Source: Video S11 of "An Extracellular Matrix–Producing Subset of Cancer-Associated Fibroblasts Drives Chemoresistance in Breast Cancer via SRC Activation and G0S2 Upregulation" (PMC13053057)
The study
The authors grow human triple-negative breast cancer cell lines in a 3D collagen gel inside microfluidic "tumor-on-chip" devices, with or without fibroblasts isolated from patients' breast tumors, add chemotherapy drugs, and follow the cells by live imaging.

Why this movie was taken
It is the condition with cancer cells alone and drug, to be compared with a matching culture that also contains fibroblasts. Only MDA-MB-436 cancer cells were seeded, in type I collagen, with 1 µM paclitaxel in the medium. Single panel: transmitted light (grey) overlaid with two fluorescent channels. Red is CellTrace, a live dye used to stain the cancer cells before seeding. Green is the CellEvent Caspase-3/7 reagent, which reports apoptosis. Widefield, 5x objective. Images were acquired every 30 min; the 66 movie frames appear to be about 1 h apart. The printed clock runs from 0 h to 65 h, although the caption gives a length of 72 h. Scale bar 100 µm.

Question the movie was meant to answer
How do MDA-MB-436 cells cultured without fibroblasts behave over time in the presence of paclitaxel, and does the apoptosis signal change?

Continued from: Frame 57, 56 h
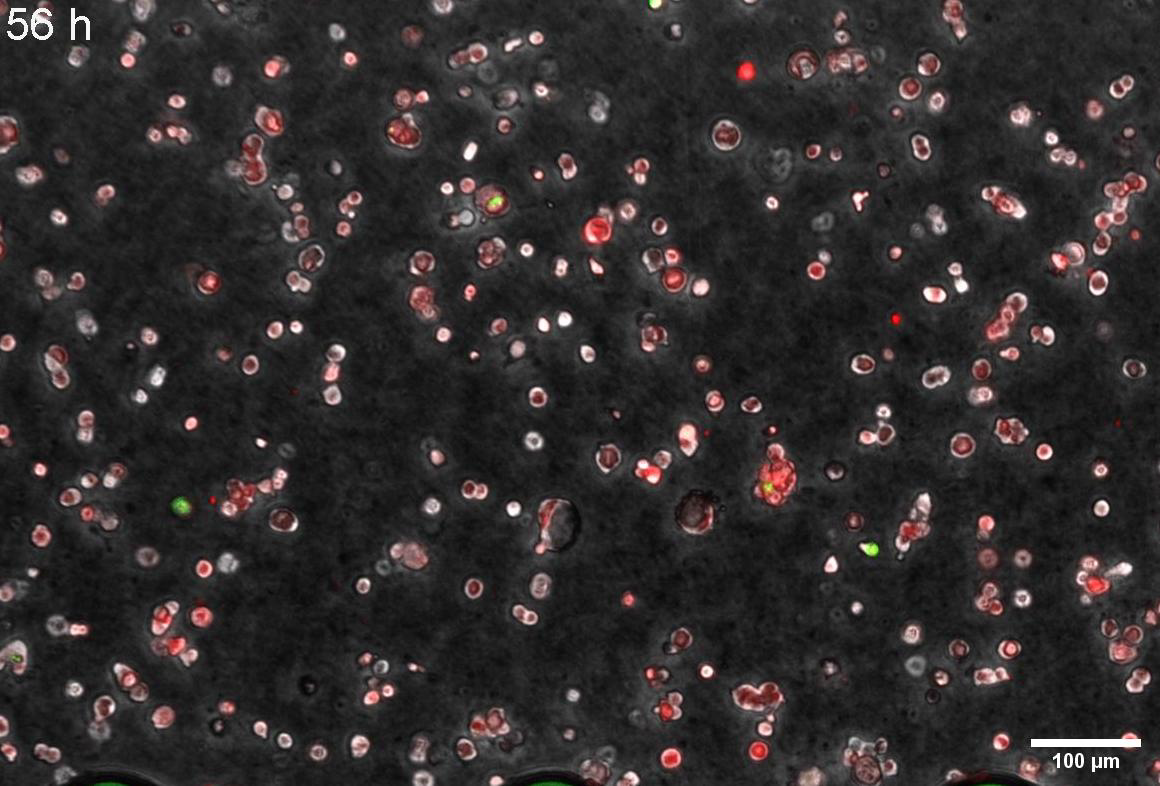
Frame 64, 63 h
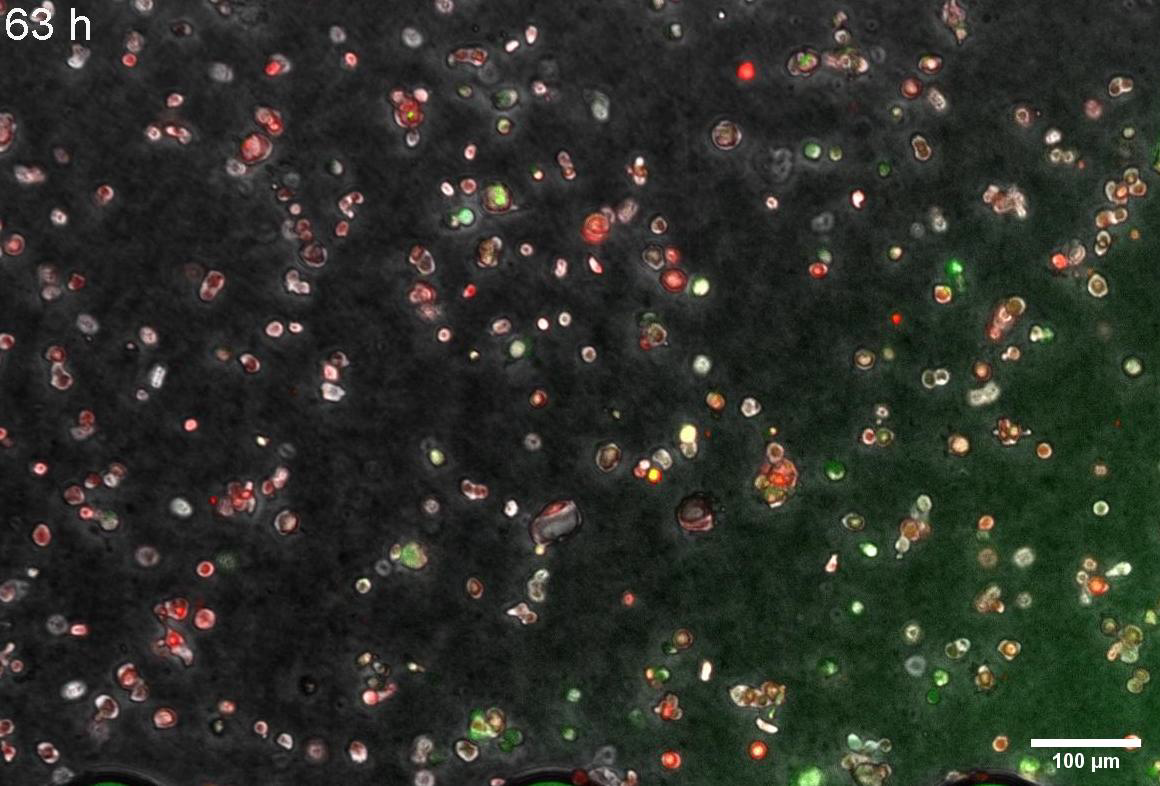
Up to 62 h the cells keep dying singly, and caspase-positive sites stay at the upper end of the range so far, dipping near 58 h and then about six to eight at once from 59 to 62 h. The cell that turned weakly positive at 53 h peaks at 57 h and is dark, compact and refractile by 58 h; another flashes only at 61 h. The shrunken cell with the bleb, lit since 51–52 h, stays positive through 62 h. The focus that has moved about inside the large lobed cell since 42 h brightens at 59–60 h and keeps shifting, while the host goes on changing shape, so a carried apoptotic body fits better than death of the host itself.

At 63 h CellEvent-channel signal appears abruptly in many cells, but I would not read this as a mass caspase wave. Cell-free collagen brightens too, in a gradient from one side, and corpses that had been dark for hours to days light up again on that side, while most outlines barely change. A fluorescent solute or fresh reagent entering the gel from that side seems likeliest; some new signals could still be genuine, and one cell had begun to light at 62 h.

The vacuolated cell elongates and reshapes around its clear interior, supporting an active cortex. Its neighbour stays caspase-negative, with its CellTrace crescent now along the lower rim.

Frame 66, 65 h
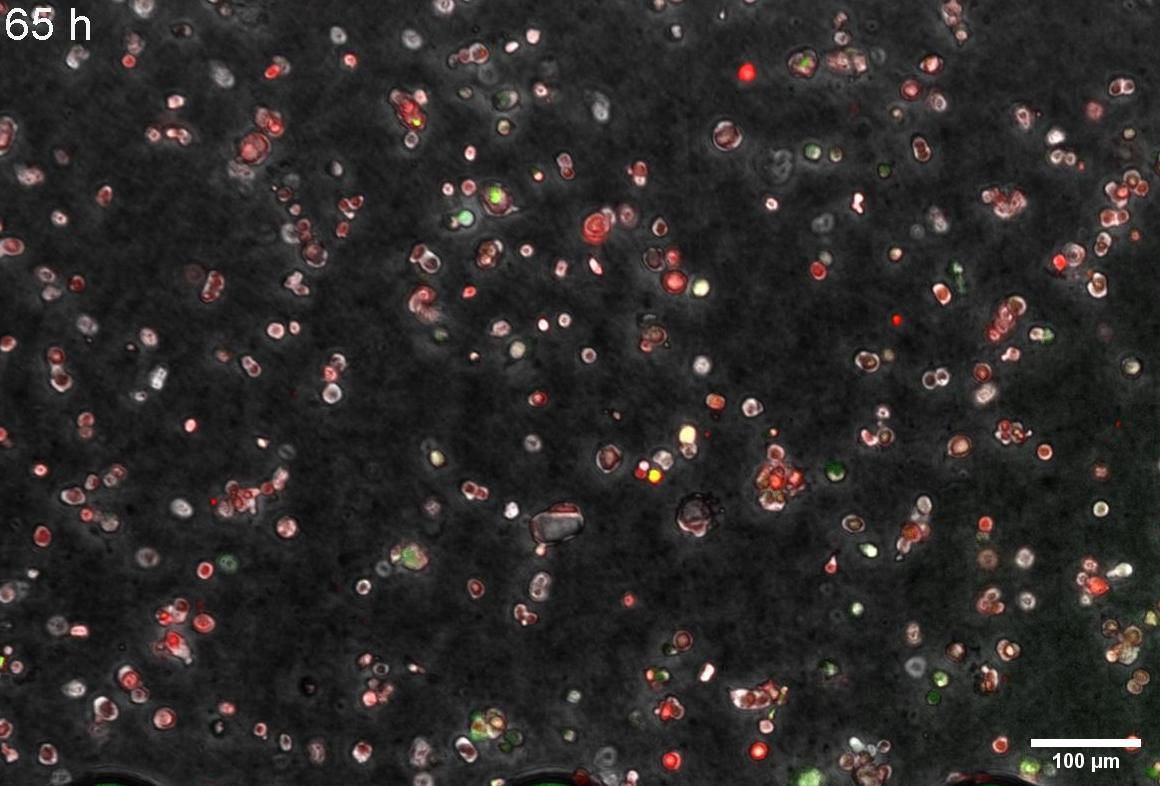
The apparent surge in caspase activity at 63 h reverses by 65 h, so most of it was not apoptosis. The CellEvent-channel haze in cell-free collagen falls to about a tenth of its peak and lingers only at the side where it was strongest, and many newly positive cells lose signal with it while keeping their outlines. Old corpses on that side behave differently: several that died hours to days earlier keep most of the signal they regained at 63 h. A fluorescent solute that entered briefly from that side and bound to dead-cell contents explains this better than altered detection, although its identity and source are unknown. The matching movie with fibroblasts shows no such haze at 63–65 h.

Some signal looks genuine: one cell that began to light at 62 h keeps brightening to 65 h. In the large cell that gained its focus at 54 h the signal remains a compact body, which could be a condensing nucleus or an engulfed apoptotic body.

The granule-ringed cell beside the vacuolated one loses more CellTrace and its rim is uneven, but the remaining crescent bulges outward, so I cannot tell a failing cell from a vacuolated one still moving. The vacuolated cell becomes blockier.

After 65 h most bodies remain CellTrace-positive and caspase-negative; this alone proves neither survival nor paclitaxel's effect.

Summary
MDA-MB-436 cells in collagen normally use dynamic microtubules to hold long processes, crawl and build a spindle. Paclitaxel freezes those microtubules. In other work it blocks protrusion of cancer cells in collagen (PMC3534040), and mitotically arrested cells meet a race between death and slippage, so each dies or escapes on its own schedule (PMC3006339).

Here, several cells begin with long processes (0 h), but most of these are gone by 13 h, leaving a rounded, nearly stationary population; one large cell regrows a thin process by 12–13 h and keeps it until about 59 h. Caspase-3/7 activation stays asynchronous, with one to eight sites lit at once up to 62 h. Some dying cells shrink and bleb before lighting, then go dark within 1–2 h; others stay lit for many hours. At least two large cells swell around clear interiors without caspase signal. A few lasting doublets (3, 23 and 40 h) suggest limited division. The broad CellEvent rise at 63 h includes cell-free collagen and re-lights old corpses on one side, then largely recedes by 65 h, so it is mostly not new apoptosis.

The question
Without fibroblasts, most MDA-MB-436 bodies stay in place, rounded and caspase-negative under 1 µM paclitaxel, while individual cells die at scattered times. The apoptosis signal rises modestly: about 13 sites light in the first 23 h and about 22 in the next 25 h, with six to eight lit at once at 59–62 h. Because each signal is typically visible for only about two frames, roughly 50 sites light by 62 h among some 200 bodies, far more than any one frame shows.

The movie answers the question partly; caspase-negative bodies may be alive, already dead or dying by another route. In the study's untreated MDA-MB-436 movie, cells keep and extend long processes to 72 h and only about nine sites light, which supports a paclitaxel effect on shape and death. Each condition is one field, and display settings may differ. The matching culture with fibroblasts has its own burst of positives around 42–48 h, partly in cells with little CellTrace that may be fibroblasts, so fibroblast protection cannot be judged by eye.

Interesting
First, one large cell grows from about 26 to 45 µm across by 38 h around a clear interior and is still reshaping at 65 h. Its granule-ringed neighbour does the same, from about 20 to 34 µm, with its CellTrace crescent circulating around the interior. Both could hold a giant vacuole, perhaps from macropinocytosis or an engulfed cell's vacuole. I am confident of the clearing, unsure of its cause. Dextran uptake, a membrane dye and a chromatin marker would test this.

Second, caspase-positive foci persist and move inside large cells that keep changing shape: one from 42 h onward in a lobed cell, another from 54 h in the neighbour of a cell that died at 44 h. Engulfed apoptotic bodies or a dying inner cell would explain this; mitosis-linked entosis is known in other epithelial cells (PMC5505699). Confidence is moderate that the foci move with the hosts, low that they are inside, since widefield images superimpose depths. Confocal imaging with differently labelled cell pools would reveal engulfment.

Third, corpses dark for hours to days regain CellEvent-channel signal at 63 h and partly keep it at 65 h, while the haze in the collagen fades. Dead cells therefore seem able to bind a passing fluorescent solute, so late counts of positives would overstate apoptosis. Scoring only onsets seen before 63 h, or adding a separate membrane-impermeant DNA dye, would avoid this.

